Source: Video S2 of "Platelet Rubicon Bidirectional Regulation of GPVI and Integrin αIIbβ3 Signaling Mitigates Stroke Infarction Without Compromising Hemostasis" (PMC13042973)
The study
The authors delete Rubicon, a regulator of autophagy, only in megakaryocytes and platelets of mice, and test what this does to platelet activation, bleeding, clotting and stroke.

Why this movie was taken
It is the live-animal thrombosis test in a knockout mouse (Rubcn f/f PF4-Cre+); Video S1 is the matching control. Platelets labelled with the fluorescent dye mepacrine were injected through the tail vein, the mesentery was exposed, and mesenteric arterioles (60-100 µm wide) were injured with 10% FeCl3 and watched by fluorescence microscopy for up to 40 min or until flow stopped. Single greyscale panel; bright signal is labelled platelets. The paper's matching still images mark an arteriole and a venule, but these frames have no vessel labels. The red clock runs from 00:00:00 to 00:17:17, most likely h:min:s. No scale bar is visible in the frames shown. The genotype comes from the file caption; the picture does not show it.

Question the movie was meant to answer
How do labelled platelets behave in the injured vessel over time, and does the vessel become blocked, and if so when?

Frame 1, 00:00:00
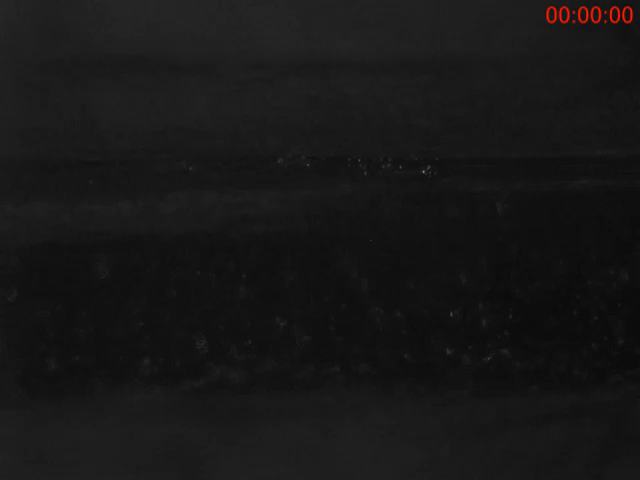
Two mesenteric vessels appear to run side by side here: a narrow one, probably the arteriole, and a much wider one, probably its venule. Their blood-filled lumens look darker than the surrounding tissue, and only the mepacrine-loaded platelets stand out. In healthy vessels, endothelium keeps platelets quiescent by releasing nitric oxide and prostacyclin and by covering collagen. In other work, FeCl3 damages endothelium through oxidation and red-cell products. Platelets then attach through von Willebrand factor and, where exposed, collagen, release ADP and thromboxane, and link through integrin αIIbβ3 and fibrinogen while thrombin lays down fibrin. Growth competes with shear, which strips loose platelets away. The experiment asks whether platelets lacking Rubicon, and so perhaps with altered autophagy, shift that balance.

At clock zero neither vessel holds a visible thrombus. The narrow vessel carries thin streaks along its axis, as expected of platelets moving during the exposure, so blood is probably flowing. A short stretch also holds sharp, separate points, possibly the first platelets tethering to injured wall, though one frame cannot prove they are stationary. The wide vessel contains scattered, dim platelets or small clusters. How long before this frame FeCl3 was applied is not shown.

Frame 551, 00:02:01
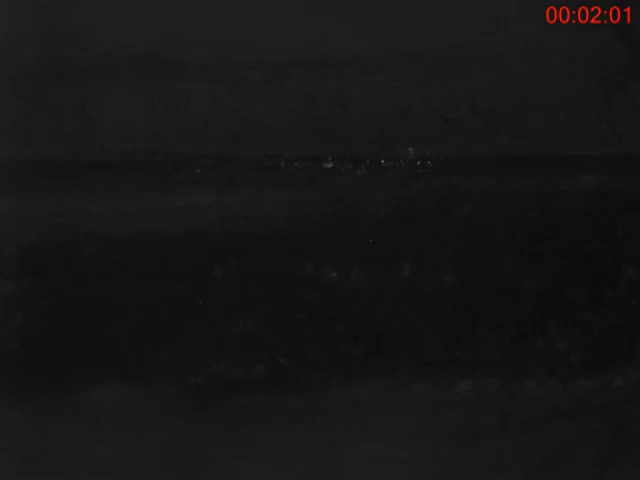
Platelets are already adhering along one short stretch of the narrow vessel without building a thrombus, which supports the earlier guess of tethering to damaged wall. Two populations share that stretch. Many points keep the same position for tens of seconds, several for more than a minute, so they are probably resident platelets held by more than single GPIb–von Willebrand factor bonds, perhaps with collagen receptors and some αIIbβ3 engaged. Many others flash in and out between them, as brief tethers or passing cells would. At a second, smaller sticky site beyond the main stretch, a bright cluster seen at about one minute creeps along the wall for some 15 seconds before it is gone. Such creeping nearly always runs the same way, so that way is probably downstream. Adhesion without accumulation suggests that local ADP, thromboxane and thrombin are still too weak to recruit further layers. A slightly brighter clump at the end is no bigger than earlier fluctuations.

In the wide vessel, clusters appear in different places each time, so none has anchored visibly. Thin axial streaks recur in the open lumen of the narrow vessel, so blood is flowing and neither vessel looks blocked.

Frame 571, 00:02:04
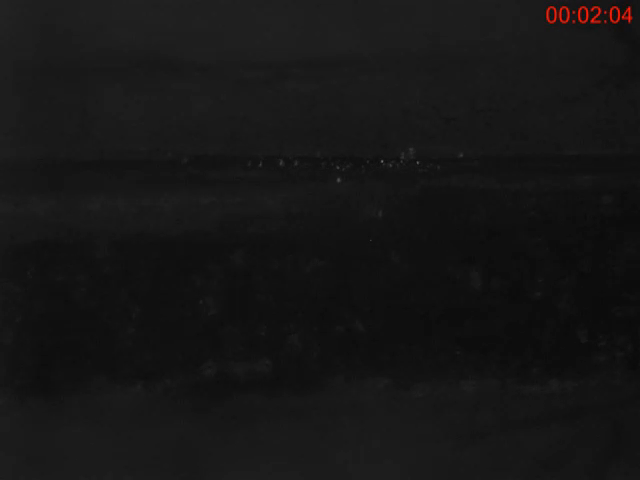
Most of the platelets in the narrow vessel's sticky stretch hold firmly over these three seconds, while a minority come and go. Nearly all the sharp points visible at the start are still in place at the end, and so is a small fluorescent spot at the vessel edge beside them. Flowing platelets would have been swept away, so this strengthens the case for adhesion to injured wall. Such platelets probably have additional integrin-mediated attachment, although the frames cannot distinguish that from longer-lasting GPIb–von Willebrand factor tethering.

The brighter clump suspected of early cohesion is no longer there, so that guess is weakened: it was probably a chance crowding or a loose aggregate that broke up or moved. Single points appear just outside the group, but may be passing platelets.

In the wide vessel, clusters again change places between views, consistent with continued flow, and their number rises and falls, so the earlier drop was not a trend. There is no thrombus growth or occlusion yet.

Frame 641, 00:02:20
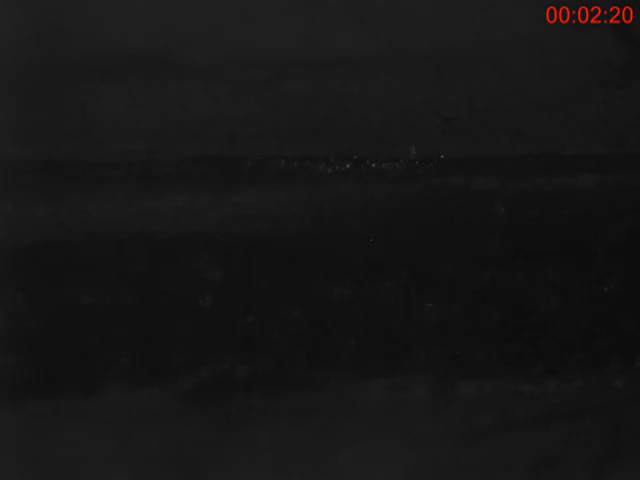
Resident platelets stay fixed along the same injured stretch of the narrow vessel, while visitors attach and leave between them, and over these 16 seconds no thrombus is built. About three quarters of the points seen at the start are in place for most of the interval. The occupied length is unchanged, and several platelets just outside the group are gone within seconds. The spot at the vessel edge fades by about 02:12 and returns faintly by 02:20, so there at least the hold was temporary, or a slight focus shift hid it. The wall can therefore hold single platelets firmly, but few newcomers stay on top of them. αIIbβ3 bridging between platelets, and local ADP, thromboxane and thrombin, are probably still too weak to outweigh shear.

In the wide vessel, clusters continue to change places, consistent with flow. Fewer show at the end, but their number has fluctuated throughout. Neither vessel shows signs of occlusion.

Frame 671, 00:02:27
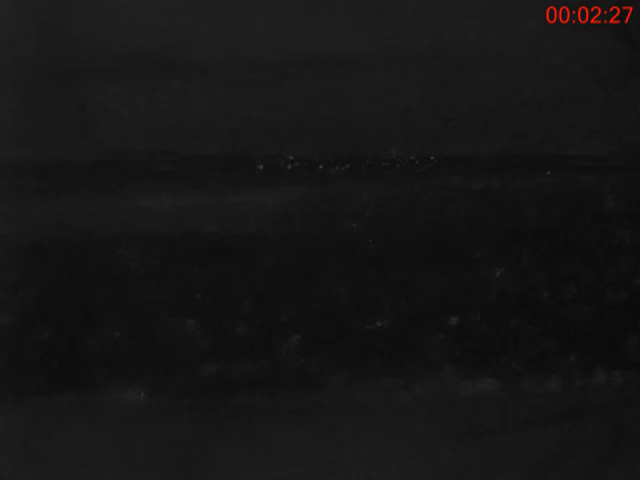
The injured stretch of the narrow vessel keeps its resident platelets and still gains no lasting clump. Roughly two thirds of the points seen at the start stay in place, while brighter newcomers appear and vanish among them. One platelet appears at the vessel's opposite edge, well beyond the main group, at 02:25 and is nearly in the same place two seconds later, shifted slightly in the probable direction of flow. It has probably tethered and begun to roll there, suggesting that some wall outside the main stretch can also catch platelets, though earlier outliers soon vanished. A small spot beside the vessel edge is visible again, but clearly farther along than the earlier one, so it is more likely a different platelet than the same one held.

In the wide vessel, mobile clusters are more numerous at the end, still within their usual fluctuation. One spot at its outer wall stays put for about two seconds, possibly adhesion, but far too brief to call a thrombus. Nothing suggests occlusion.

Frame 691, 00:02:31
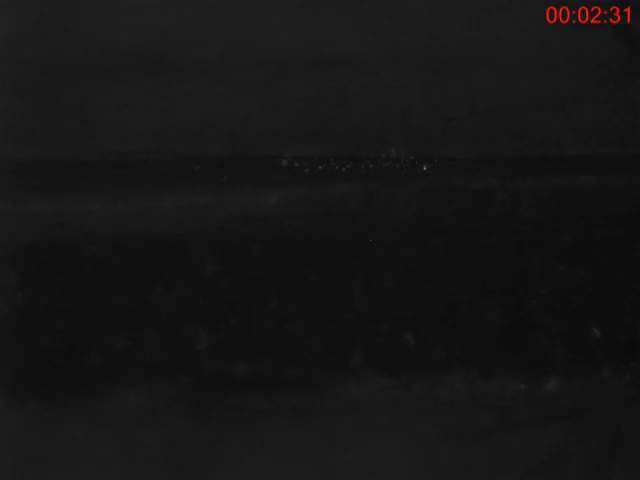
Platelets already in the injured stretch of the narrow vessel keep their places, yet capture still does not progress to a thrombus. Nearly all the points in the main group stay put over these four seconds, while single platelets outside it tether and leave. The platelet at the opposite edge is gone by 02:29, so its suspected tethering was brief. Another, on the other side of the main group, keeps its place from 02:29 to 02:31, so a second outlying patch of wall can probably hold a platelet for a couple of seconds. Thin streaks in the lumen at 02:27 and 02:29 suggest that flow continues and can carry off weakly bound cells.

The small edge spot also stays in place throughout. This fits adhesion, though one platelet and rapid replacement look alike here.

In the wide vessel, clusters keep changing places, and fewer are distinct at the end, within their usual fluctuation. Faint clusters recur along its outer wall without building up, perhaps platelets in slower near-wall flow. Neither vessel appears blocked.

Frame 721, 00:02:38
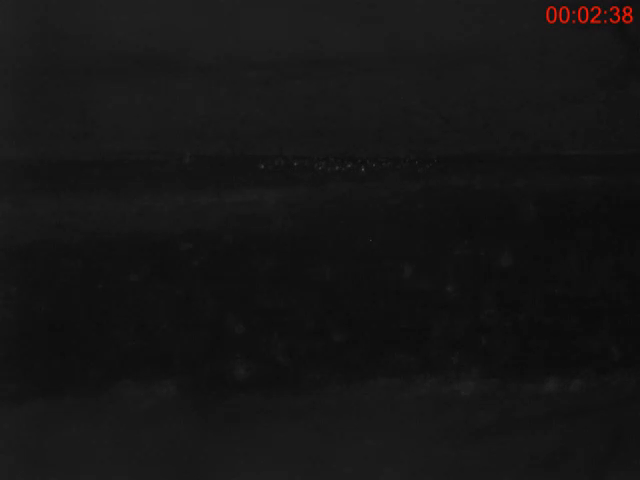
Resident platelets still hold along the injured wall of the narrow vessel while newcomers attach and leave, and the stretch that catches them may be widening slightly. By 02:36 platelets occupy a little more wall at one end of the group, and they are still there at 02:38. Most other points keep their places, so this could be new tethering just past the injured zone, though it concerns only one or two cells.

The small edge spot is visible at 02:34 and 02:36 but no longer distinct at 02:38, so that platelet was probably shed. A bright outlying platelet at 02:36 is also gone two seconds later, and a fast streak in the open lumen shows that blood is still flowing. The wall, then, retains some platelets while shear removes others, probably according to how many integrin bonds each has formed.

In the wide vessel, clusters change places between views. Patches recur along its outer wall from 02:32 onward without clear growth, perhaps slow near-wall platelets or, as in other venules, platelets riding on rolling leukocytes. Neither vessel is blocked.

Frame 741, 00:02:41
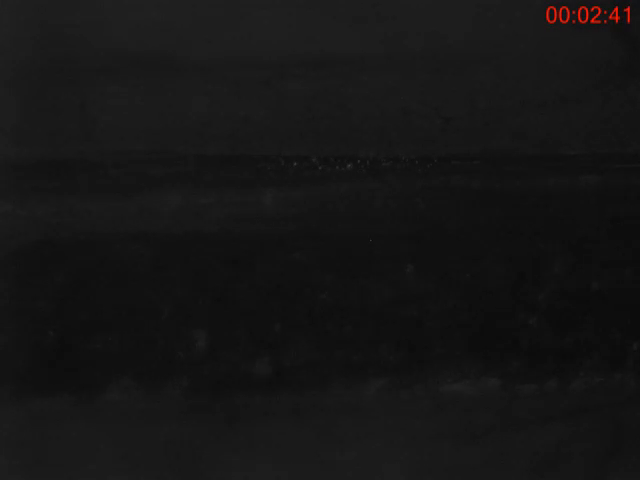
Platelets in the injured stretch of the narrow vessel mostly stay where they are, and gains and losses among the rest look balanced. The group occupies about the same length of wall from 02:38 to 02:41, so the suspected widening has not progressed and may be only fluctuation. Nearly all the points seen at the start keep their places, but no clump grows on them, so resident platelets are still not recruiting a second layer. A faint spot at the vessel edge, well away from the group, stays near one place from 02:38 to 02:39 but is gone by 02:41, another probable brief tether. Thin axial streaks just beyond the group and farther along at 02:41 are platelets moving during the exposure. Blood is therefore still flowing past the captured cells, and the shear it creates probably helps remove those without enough αIIbβ3 bridging.

In the wide vessel, clusters take new positions in each view and are dimmer at the end, possibly partly from focus. Patches along its outer wall persist as a zone but change form without clear growth, so slow near-wall traffic remains as plausible as adhesion. Neither vessel is blocked.

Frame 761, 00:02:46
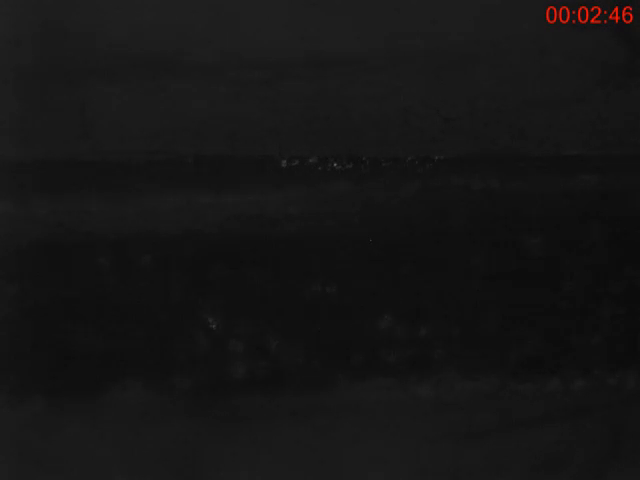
Platelets in the narrow vessel are beginning to cluster locally on top of the resident ones. A compact bright clump appears at one end of the group at 02:46. Two seconds earlier no clump stood out there, so it may be a few platelets cohering or only chance crowding, like the earlier clump that dispersed. A fainter patch just beside it becomes visible by 02:44 and is still there at 02:46. A bright point near the middle lies a little farther downstream at 02:46 than at 02:44, in the direction of the earlier creeping, so it may be one platelet rolling along the wall on GPIb–von Willebrand factor bonds. Most dimmer points keep their places. Outlying points on both sides at about 02:43 are not distinct by 02:46, so capture beyond the main stretch remains brief.

In the wide vessel, clusters occupy new positions in each view and are brighter at the end, one visibly granular. These could be small platelet aggregates or platelet-bearing leukocytes; in other work, mepacrine also labels leukocytes. The outer-wall patches do not clearly grow. Neither vessel is blocked.

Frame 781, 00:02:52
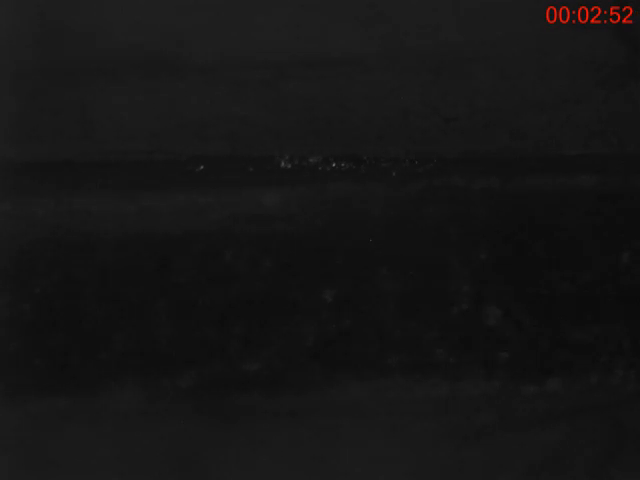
Platelets at one end of the group in the narrow vessel now hold together, not just singly. The clump that formed there by 02:46 is still in place at 02:52, outlasting the earlier one, so chance crowding is less likely and a few cohering platelets more so. Some αIIbβ3–fibrinogen bridging may be starting there, although a sticky patch of wall refilled by new platelets would look similar. The clump looks looser at the end and has not clearly grown, and the faint patch beside it persists. The bright point near the middle has stopped shifting and keeps its place for these six seconds, as a rolling platelet would once integrins arrest it.

Elsewhere, dim points in the far half keep their places while brighter visitors change every two seconds. Beyond the clump, one outlying platelet stays from 02:50 to 02:52, and a brighter, elongated one appears farther out, tethered or passing.

In the wide vessel, clusters keep changing places, and a brighter patch at its outer wall at 02:50 is gone two seconds later, consistent with traffic rather than growth. Neither vessel looks blocked.

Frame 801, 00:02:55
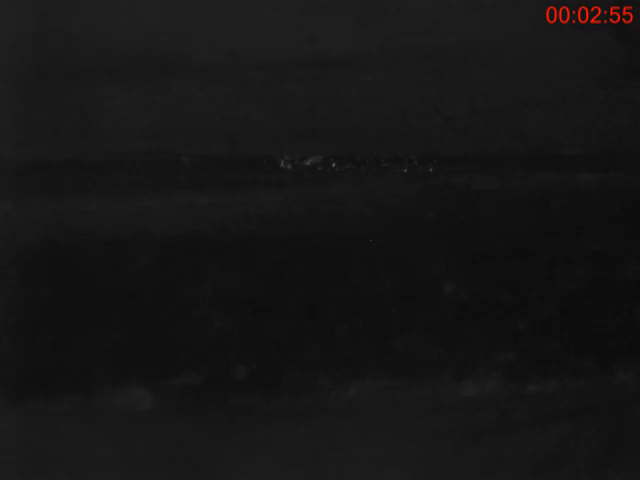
Platelets at one end of the group in the narrow vessel are holding on more convincingly, and the patch beside the first clump has begun to gain platelets. The clump first seen at 02:46 stays in place through 02:55. The patch, faint until now, becomes distinctly brighter in the same place by 02:55 while the clump beside it does not, so a focus change is a poor explanation and local recruitment a better one. The bright spot near the middle has not moved either. A few platelets there have probably added αIIbβ3–fibrinogen links to their first tethers, though the deposit remains tiny.

In the far half, dim resident points stay while bright ones come and go: few stand out at 02:53, then two sharp ones appear by 02:55. The elongated outlier and its neighbour at 02:52 are gone within a second or so, so both were passing or only briefly tethered.

In the wide vessel, fewer clusters are distinct in mid-lumen at the end, while a patch at the outer wall brightens from 02:53 to 02:55. Earlier wall patches vanished within seconds, so slow near-wall traffic remains likely. Neither vessel looks blocked.

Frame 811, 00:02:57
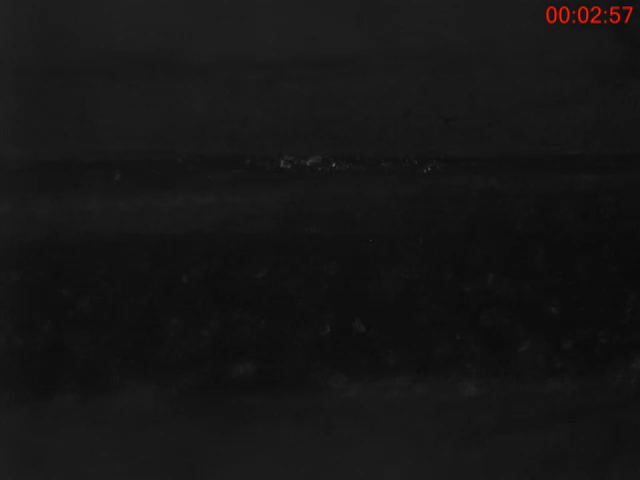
Platelets at one end of the group in the narrow vessel keep their hold, and most of the single resident platelets do too. The clump, the patch beside it and the bright spot near the middle all stay in place from 02:55 to 02:57, so the clump has now lasted about 11 seconds. Lasting this long against flow favours stable attachment, probably with some αIIbβ3–fibrinogen bridging, over chance crowding. The patch keeps the brightness it had gained by 02:55; two seconds are too short to show whether recruitment continues. At the far end, two separated bright points give way to a close pair, and a new platelet appears near the opposite edge, well beyond the clump, either tethered or passing.

In the wide vessel, more clusters are distinct in mid-lumen, within their usual fluctuation. The brightest patch along the outer wall at 02:55 is gone, again favouring near-wall traffic over a growing deposit. Neither vessel looks blocked.

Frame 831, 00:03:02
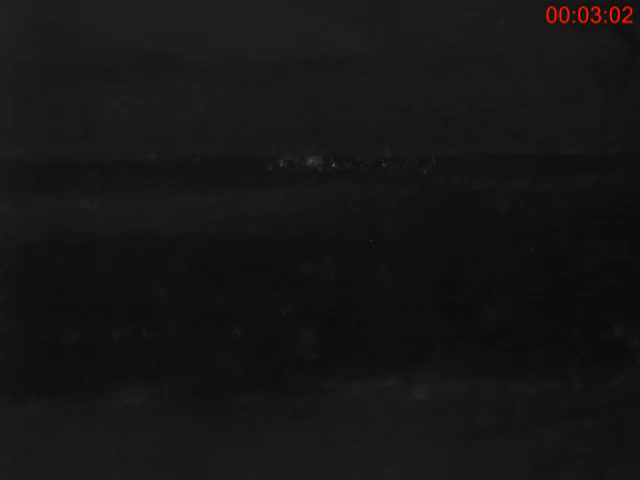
Platelets are accumulating at one spot in the narrow vessel: the patch beside the original clump is now the likeliest centre of a thrombus. It becomes brighter and more compact by 02:59 and brighter again by 03:02, continuing the gain first seen at 02:55, so arriving platelets are probably bridging to those already there through αIIbβ3–fibrinogen. The original clump keeps its place but looks looser and dims slightly, while the bright spot near the middle has not moved. Growth in one deposit and loss in its neighbour point to a local difference in adhesion or activation and not to a focus change.

At the far end, one platelet stays at the edge of the group from 02:57 to 03:02 while brighter neighbours change. At the other end, a platelet appears just past the clump by 03:00 and is still nearby at 03:02. The outlier near the opposite edge is gone by 02:59, so its contact was brief at most.

In the wide vessel, mobile clusters rise and fall in number, and patches along the outer wall change without lasting growth. Neither vessel looks blocked.

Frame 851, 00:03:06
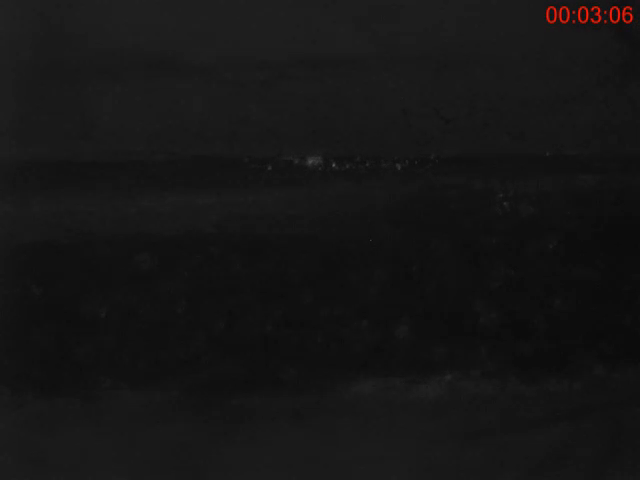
Platelets are now consolidating at one spot in the narrow vessel while a neighbouring cluster comes apart. The patch beside the original clump stays compact and in place from 03:02 to 03:06 and gains slightly, having brightened step by step since about 02:53. Recruitment has therefore begun to outpace loss there, probably because αIIbβ3–fibrinogen bridging and locally released agonist hold each newcomer. The original clump is still visible at 03:04 but reduced to a few faint points by 03:06, so its platelets were probably less firmly bridged than they seemed at 02:57. The bright spot near the middle stays put.

At the far end, the platelet that had held since 02:57 is gone by 03:06, while another nearby keeps its place from 03:04. An outlier before the group lasts about two seconds, then disappears. Capture outside the patch is still partly reversible.

In the wide vessel, clusters surge at 03:04 and thin out again by 03:06, in new positions, as expected of moving traffic. Neither vessel looks blocked.

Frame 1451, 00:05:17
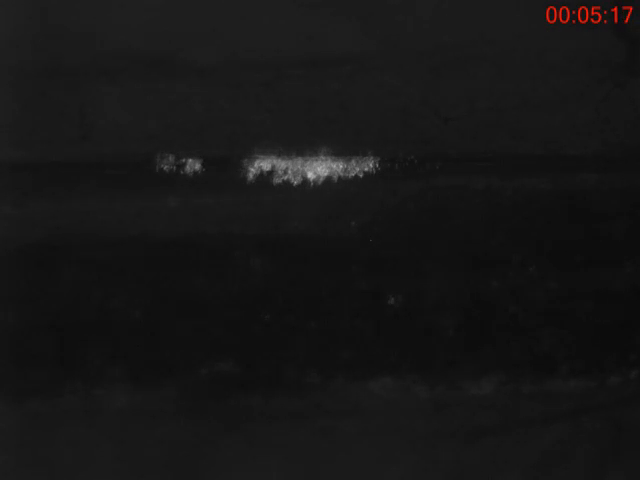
Platelets have shifted from adhesion without accumulation to sustained aggregation, and a real thrombus has formed in the narrow vessel. The compact patch at 03:06 was its nucleus: the deposit enlarges there by 03:28, spreads both ways along the wall, is nearly continuous by 04:12, and takes in a separate cluster at its far end by 04:56. It also thickens, sending a ragged front across most of the apparent lumen by 05:17. Its granular texture stays in place as it enlarges, so new platelets are adding to an anchored body. Growth this steady suggests that secreted ADP, thromboxane and probably thrombin now activate arriving platelets, so αIIbβ3–fibrinogen bridging outpaces shear.

A second deposit begins as faint points beyond the near end, which is the downstream side if the earlier creeping followed the flow. It fluctuates until 04:33, then grows into two adjoining clumps. Platelets at the far end of the old group remain sparse, so recruitment is uneven.

The lumen is not sealed: streaks of moving platelets still appear beside the thrombus. In the wide vessel, clusters still change places without visible thrombus growth.

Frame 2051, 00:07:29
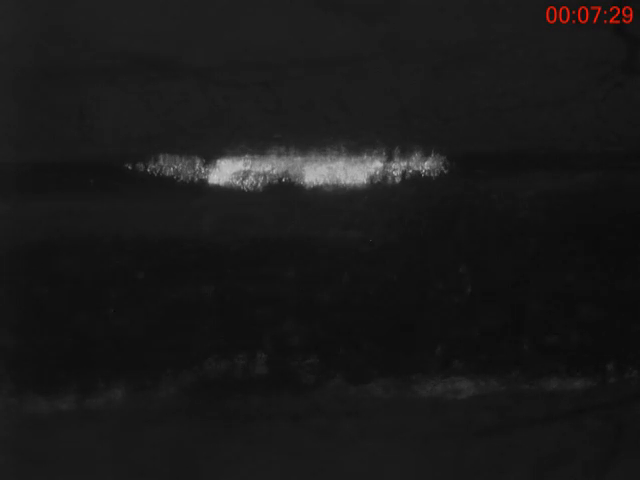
The thrombus in the narrow vessel is joining up and filling more of the lumen, while weaker parts are still reshaped or lost. Its near end advances toward the second deposit in each view and meets it by 07:29. The texture behind this edge stays in place, so platelets are probably settling on its downstream face, with less sliding of the whole mass. Points at the far end, sparse at 05:17, fill in to form a dense tail.

The second deposit is less secure: one of its two clumps is gone by 05:40, and the other bulks up until 06:24, then is abruptly reshaped within seconds, losing its lumen-side bulge and stretching downstream. Part probably embolised. The main mass also bulges into the lumen by 07:07, then lies flatter. Its bright, dense regions probably have more αIIbβ3 bridging, and perhaps fibrin, than the granular tails.

The thrombus now spans most of the apparent lumen, but streaks of moving platelets show in the lumen beyond both ends, so flow continues. In the wide vessel, outer-wall patches brighten from about 06:10, and from about 07:00 most keep their places between views while small clusters settle on the lumen side. Venous platelets, perhaps with leukocytes, are therefore beginning to adhere.

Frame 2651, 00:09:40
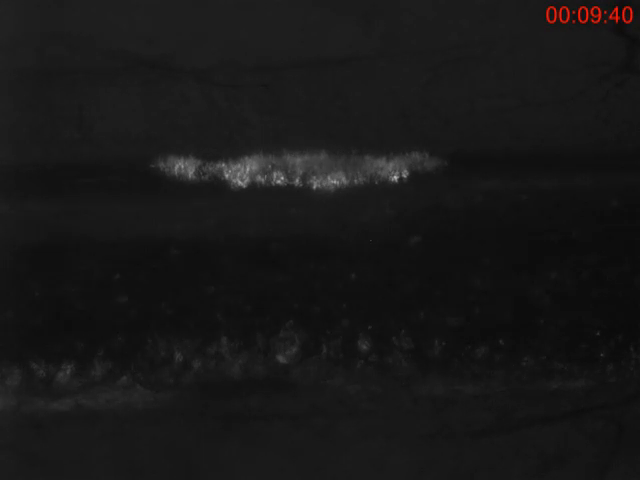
The thrombus has stopped extending and loses much of its bright material within a nearly fixed footprint. Its total mepacrine signal falls by almost two thirds between 07:29 and about 09:07, while its length barely changes and its texture stays in place. The two bright, bulky masses break down into granular signal one after the other, the downstream one first, so by 08:57 the last dense zone lies at the upstream part. That order runs against the creeping direction, so shear did not drag the dense zone there; platelets were probably eroded, or lost dye, progressively from the downstream side. Mepacrine concentrates in dense granules and escapes when they secrete, and thinning or focus could add to the dimming.

From 09:07, bright granules appear along the lumen-facing margin and the signal rises again. Fresh platelets are probably joining a degranulated, αIIbβ3- and perhaps fibrin-bound core. That needs continuing flow, and streaks of moving platelets on both sides confirm it.

In the wide vessel, adhesion spreads: clusters along the outer wall keep their places between views, become larger and rounder, and project into the lumen by 09:40. They are probably mural platelet aggregates, perhaps with leukocytes. Part of the earlier wall band fades as they grow elsewhere.

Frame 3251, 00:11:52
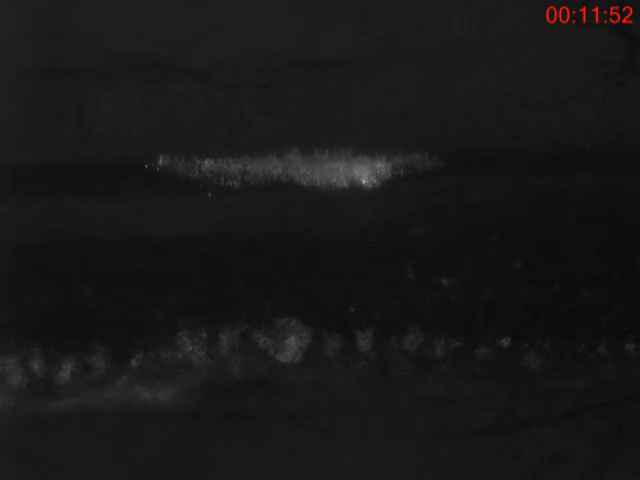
The thrombus in the narrow vessel goes through a second round of building and loss within almost the same footprint. Bright granular platelets thicken its near-central part and the signal more than doubles between 09:30 and 10:31, supporting the reading that fresh cells were joining at 09:40. The signal then falls by more than half by 11:52. As after 07:29, the remaining dense zone lies farther and farther upstream, toward the far end. Dragging by shear would move it the other way, so successive loss or dye release from the downstream side, with new deposition upstream, fits better. The near tip is abruptly shortened at about 10:40, with separate points just beyond it beforehand, which looks like shedding of a loosely αIIbβ3-linked end. Streaks of moving platelets still appear in the lumen beyond both ends, so the vessel is not occluded.

In the wide vessel, the rounded aggregates along the outer wall are firmly anchored: the largest keeps its place for two minutes and fills out, and several neighbours also stay put and grow. They remain probable mural platelet aggregates, perhaps with leukocytes, while mid-lumen clusters still change places.

